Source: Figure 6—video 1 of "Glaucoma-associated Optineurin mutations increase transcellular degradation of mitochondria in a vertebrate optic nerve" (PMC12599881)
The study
The authors live-image optic nerves of anaesthetised Xenopus laevis tadpoles (about stage 48) and ask how human OPTN variants, including glaucoma-associated ones, affect mitochondria of retinal ganglion cell (RGC) axons.

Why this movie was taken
It belongs to repeated imaging of sparsely labelled axons. A few eye progenitor cells from transgenic donors were transplanted into host embryos, so only a few RGC axons are labelled. Printed labels: Mito (red; probably MitoTracker Deep Red), OPTN (orange; mCherry-OPTN) and LC3b (green; EGFP-LC3b, also diffuse in axoplasm, so used to outline axons). Single panel, spinning-disc confocal. Unsure: the published caption (M98K OPTN, 8 min, 1 µm bar) does not clearly fit these frames and the video captions may be swapped; the variant may be E50K. About five time points, perhaps 2 min apart; no clock is printed and the bar length is uncertain.

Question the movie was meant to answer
Where do the mitochondrial and OPTN signals lie relative to the LC3b-labelled axon, and do their position, shape or brightness change over several minutes?

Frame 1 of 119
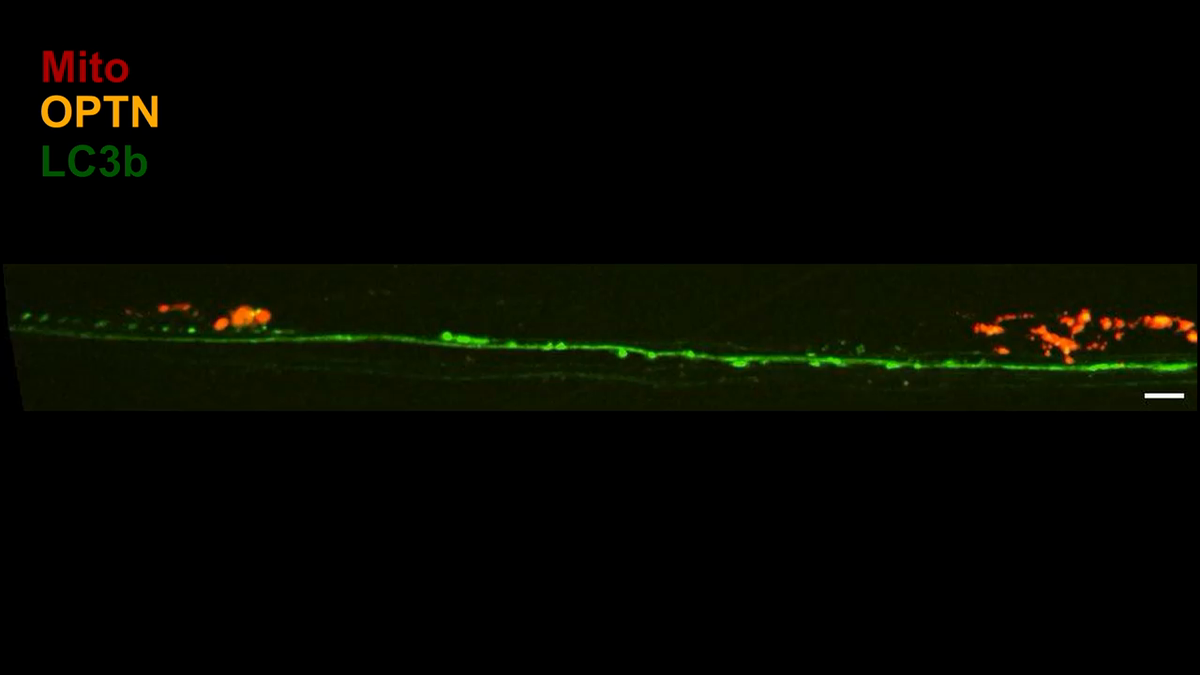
Retinal ganglion cells send long axons through the optic nerve to the brain, and mitochondria supply ATP along the way. Worn mitochondria can be carried back toward the cell body for degradation, destroyed locally by mitophagy, or, as reported in the optic nerve head, shed and broken down by neighbouring glia. OPTN is a mitophagy receptor: it binds ubiquitin on damaged mitochondria and LC3 on the forming autophagosome membrane. Here a few donor axons carry human OPTN and LC3b reporters in an unlabelled host nerve, so OPTN-bearing material outside their outlines could reveal release.

At the start, diffuse LC3b traces a thin, continuous axon, perhaps a small bundle, studded with bright swellings and accompanied by fainter fibres and a row of separate LC3b-positive beads. The swellings could be varicosities or LC3b-rich autophagic compartments. Mito and OPTN signals largely coincide in irregular clumps at two sites beside the axon, with very little along its shaft. One clump nearly touches the axon, but most lie clear of its outline. This fits mitochondria and OPTN already outside the axon, perhaps in glia, but a single frame cannot show release. Axons with little LC3b, or autofluorescence shared between channels, could look similar.

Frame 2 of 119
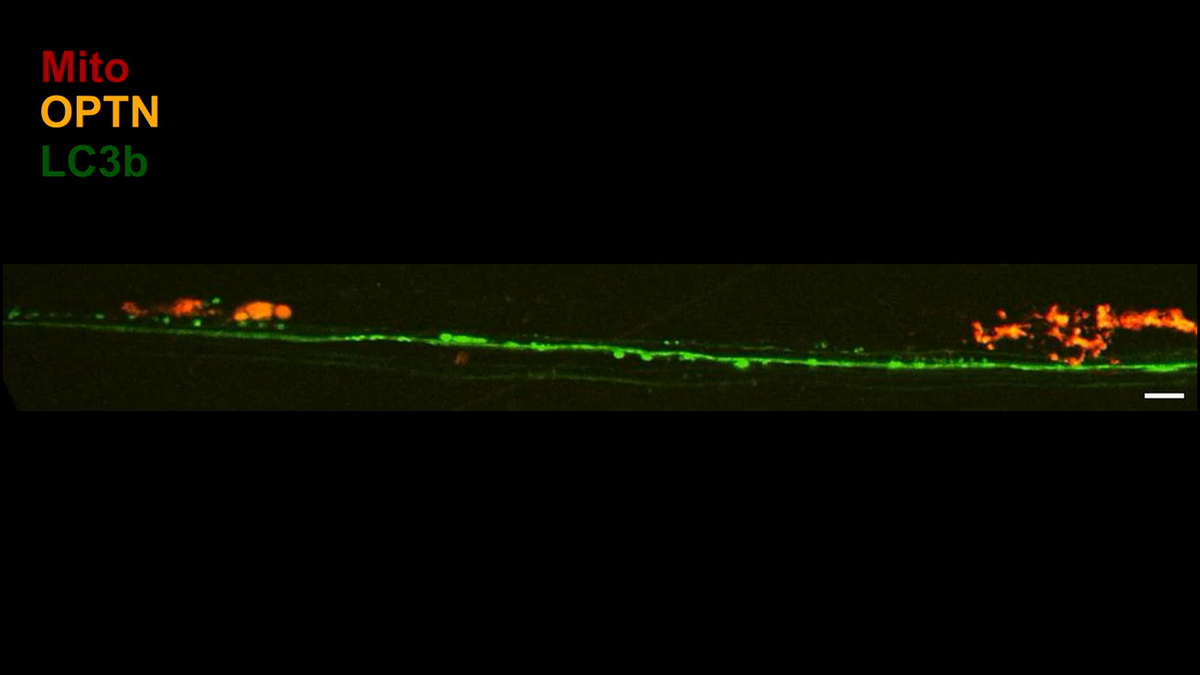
The material beside the axon rearranges while the axon's main LC3b swellings hold still. At the larger site, separate Mito-OPTN clumps give way to a more continuous, branching mass covering about half as much area again, and the part that nearly touched the axon now meets its LC3b-labelled edge over a longer stretch. At the other site the loose clump spreads and brightens severalfold, and a small LC3b-positive body appears at its margin. The rounded bodies there shift together along the nerve toward the larger site, by about half the printed bar, past small LC3b beads that move much less. Drift alone cannot explain such unequal movement, though a change in focal depth or nerve tilt could add to it.

Mito and OPTN still coincide as the clumps change shape, as expected if they share a compartment, although shared autofluorescence would do the same. The clumps do not run along the shaft as axonally transported mitochondria would. Probably they sit inside a motile neighbouring cell, such as a glial cell or phagocyte. Contact with the axon could mean uptake or mere overlap, and no piece is seen leaving it. A faint new Mito-OPTN spot lies on the axon's opposite side, origin unknown.

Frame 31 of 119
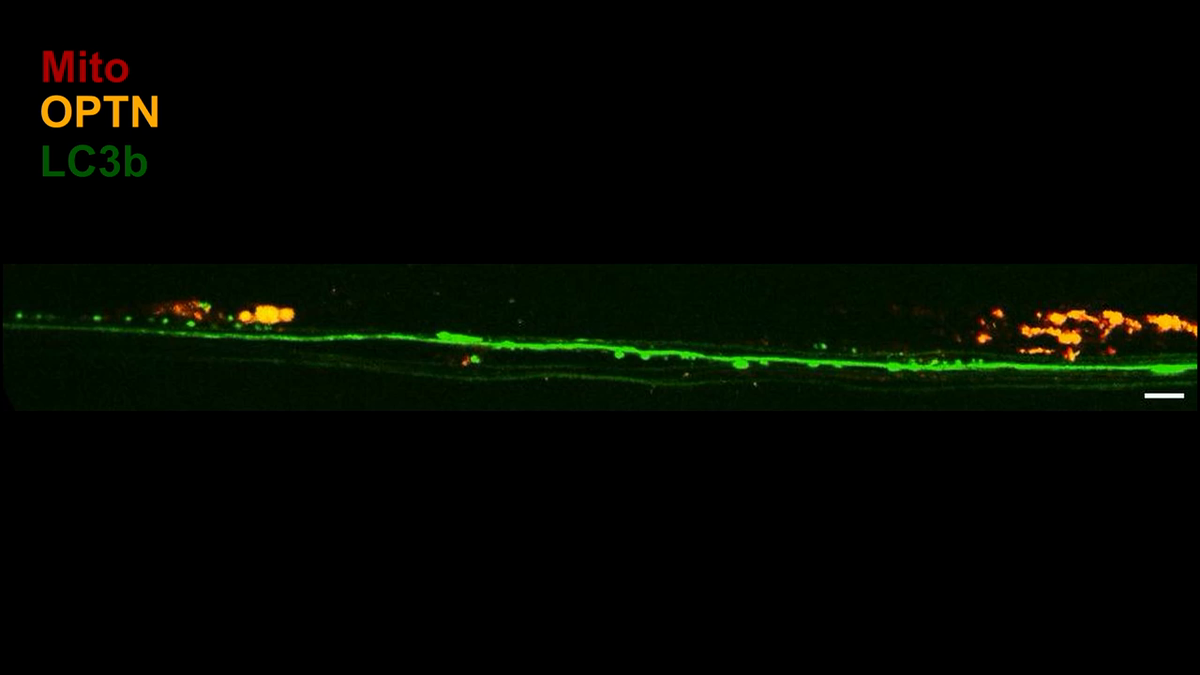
The cell or cells holding the Mito-OPTN material keep remodelling while the axon and its main LC3b swellings stay put. At the larger site, the branching mass breaks into compact clumps and short strands, several now lying parallel to the axon. The part that met the axon's edge has drawn back, leaving a gap about as narrow as the axon itself. That fits a glial or phagocyte process probing the axon, or overlap in depth, better than a stable bridge. No main axonal swelling is lost, so release remains unseen. At the other site, the rounded bodies persist while the looser clump beside them loses Mito signal, and LC3b-positive bodies now overlap its margin. Those could be autophagic compartments meeting it, or beads of a fibre crossing behind it.

OPTN appears to outweigh Mito in most clumps. Loss of mitochondrial dye could do this, but LC3b also brightens by about a third along the whole axon and the background shifts, so a change in signal scaling is likelier. Across the axon, the small Mito-OPTN spot now has an LC3b-positive bead against it. That is the arrangement expected of mitochondria meeting autophagic membrane, though the bead could belong to a faint fibre nearby.

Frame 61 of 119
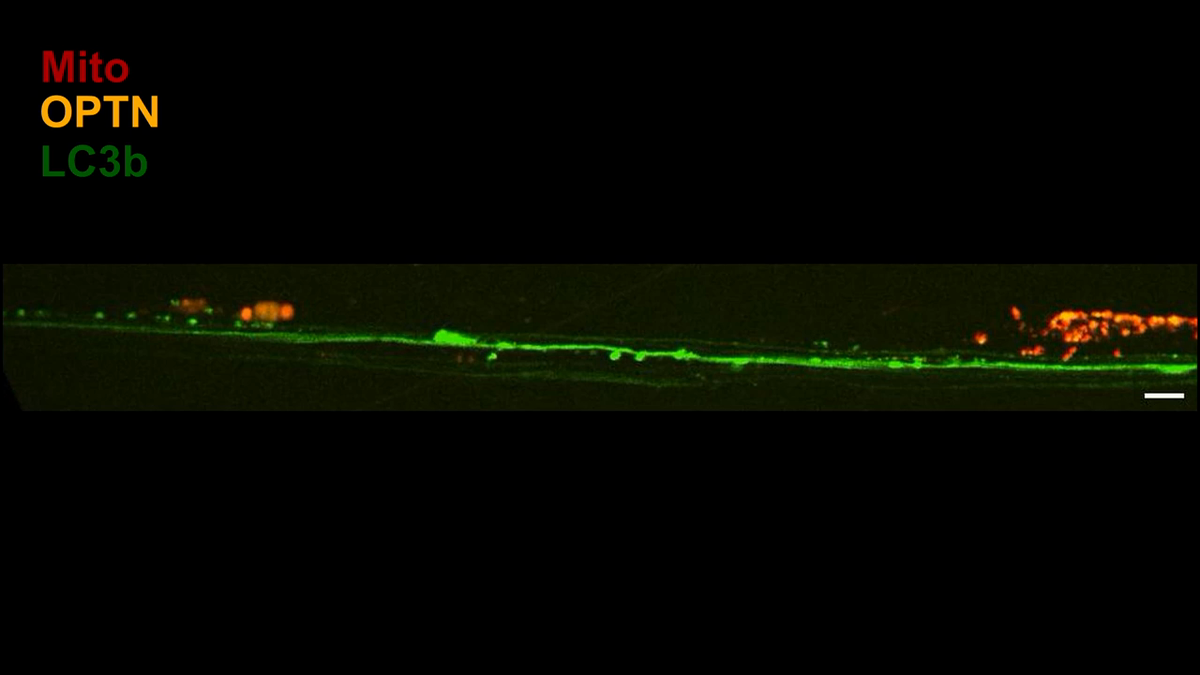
The cell or cells holding the Mito-OPTN material keep repacking it: at the larger site, thick clumps and strands give way to smaller rounded granules, many lined up in a row parallel to the axon. Granules shifting within a phagocyte or glial process could do this, though another focal plane through the same cell could contribute, and the brighter scaling of the previous view would have made neighbouring granules look fused. The pieces nearest the axon shorten or tilt but stay outside its bright LC3b outline.

OPTN now falls relative to Mito at both sites together, reversing the previous shift. A reversal this uniform supports signal scaling over real OPTN loss. The loose clump at the smaller site fades further than the rounded bodies beside it, with LC3b-positive bodies still at its margin.

The axon's largest LC3b swelling bulges, thickening by roughly a quarter while the shaft as a whole dims. Local swelling of axoplasm or a turn of a flattened swelling would both look like this. Another swelling flattens, but no Mito-OPTN material appears beside either, so there is still no sign of release. Across the axon, the Mito-OPTN spot has nearly faded and the closest LC3b bead now lies farther along the nerve. If it is the same bead, the two have parted, which weakens the idea of mitophagy there.

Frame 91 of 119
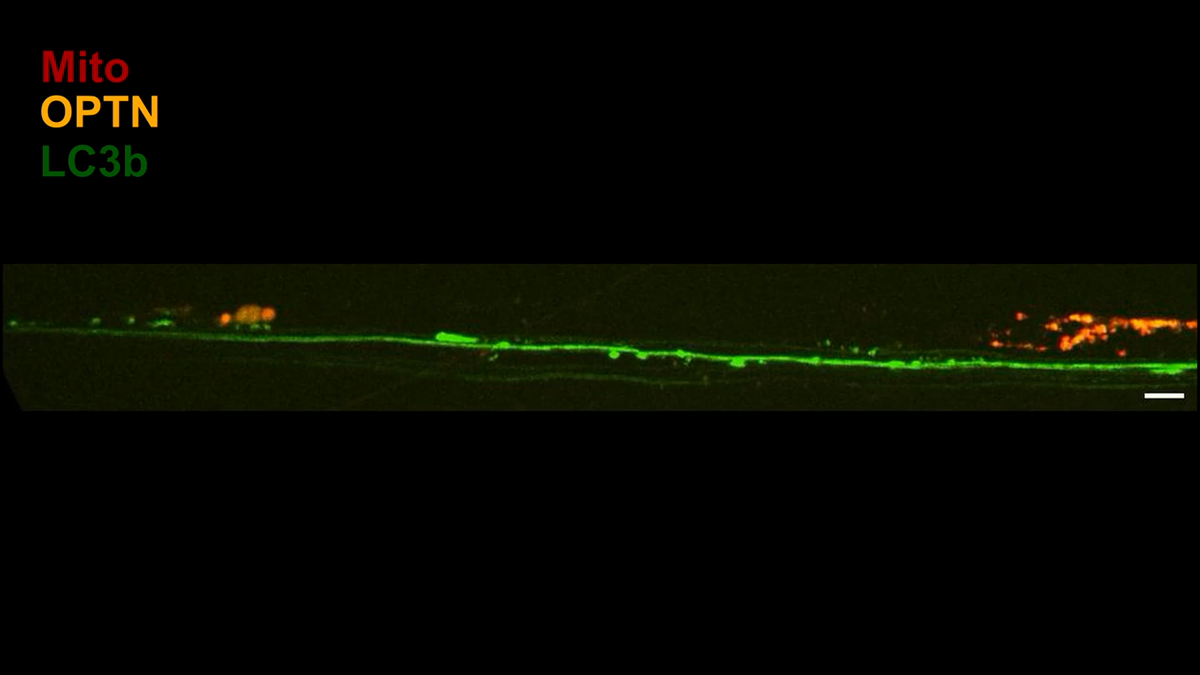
The cell or cells holding the Mito-OPTN material draw their granules together again: at the larger site, the scattered row gives way to a forked arrangement, with a thick strand slanting toward the axon and a denser run farther along. The material covers about a quarter less area than before, so some is lost, out of focus or beyond the field. The strand stops short of the LC3b outline, and the oblique piece that lay closest to the axon is no longer separate, so the gap widens; one small granule keeps roughly its place. Regrouping fits compartments being moved within a living neighbour, although individual granules cannot be followed between such widely spaced views.

At the other site, the rounded bodies slide back along the nerve by about half the printed bar, keeping their order, while the small LC3b beads beneath them stay where they were. The surrounding tissue therefore did not carry them: probably the cell holding them moved, unless they lie at another depth and the nerve tilted. The loose clump beside them has all but vanished, and LC3b-positive material now forms a short streak where two of the separate beads lay.

The main axonal swellings stay put. The largest flattens and another regains its rounded bulge, without new Mito-OPTN material beside either. Across the axon only a faint Mito-OPTN trace and a dim LC3b bead remain, so neither mitophagy nor release is shown there.

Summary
Retinal ganglion cell axons depend on mitochondria, and OPTN can link damaged ones to LC3-bearing autophagic membrane. Here sparse donor axons lie in an unlabelled host nerve. The movie holds five separate views (frames 1, 2, 31, 61 and 91), each then held still. No clock is printed, so the interval is unknown; 2 min is only an assumption.

In the first view, LC3b outlines a continuous, swollen axon, while Mito and OPTN coincide in clumps at two sites beside it. In the second, the larger group becomes a branching mass that meets the axon's edge and covers about half as much area again. It then draws back into clumps and strands, breaks into small granules and regroups into a fork, covering less area than at the start. At the other site the rounded bodies keep their order, shift along the nerve by about half the printed bar in the second view, and are nearly back by the last, while small LC3b beads beside them move little. Looser material there expands, then fades almost completely.

The axon stays intact and its main swellings hold position, though some change shape. Motile glia or phagocytes probably carry the clumps, but changes of focus or nerve tilt could contribute.

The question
Partly answered. Most Mito-OPTN signal lies beside the LC3b-labelled axon, outside its outline, in all five views. Its shape and arrangement change between views. The nearest material almost touches the axon in frame 1, meets it in frame 2, then lies progressively farther off. Brightness is less reliable: OPTN rises relative to Mito in frame 31 and falls at both sites in frame 61, probably from signal scaling.

The movie does not show material leaving the axon. Nor does it establish that the clumps came from this axon, since unmarked host cells, axons with little LC3b and autofluorescence remain possible. The axon is about an eighth of the bar wide, so a 1 µm bar would make it implausibly thin for light microscopy; the bar is probably longer. The variant is uncertain and no control is shown.

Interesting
1. The larger-site clumps and the rounded bodies contain little visible LC3b, whereas LC3b-positive bodies touch or overlap the margin of the loose clump before it fades. Acidic degradative compartments could dim EGFP, as known for EGFP-LC3 (PMC4207750), while sparing mCherry, or LC3b may never have entered. The arrangement is fairly clear; the cause is a guess. Neutralising lysosomes, or using an acid-stable LC3b tag with a lysosomal marker, would test this.

2. The two sites behave differently: one repeatedly changes between connected and granular arrangements, while the other keeps rounded bodies that move to and fro past nearly fixed LC3b beads. They could be different digestion stages or different cell types. The contrast is moderately certain, its meaning weak. Labelled glia and macrophages, imaged in faster volumes, would separate cell movement from focal change.

3. Axonal LC3b swellings stay nearly fixed while the largest bulges (frame 61) and then flattens (frame 91). They could be varicosities or stalled autophagic compartments. Position is well supported; identity is not. A plain cytosolic fluorophore and lipidation-deficient LC3b would distinguish swollen axoplasm from autophagic membrane.

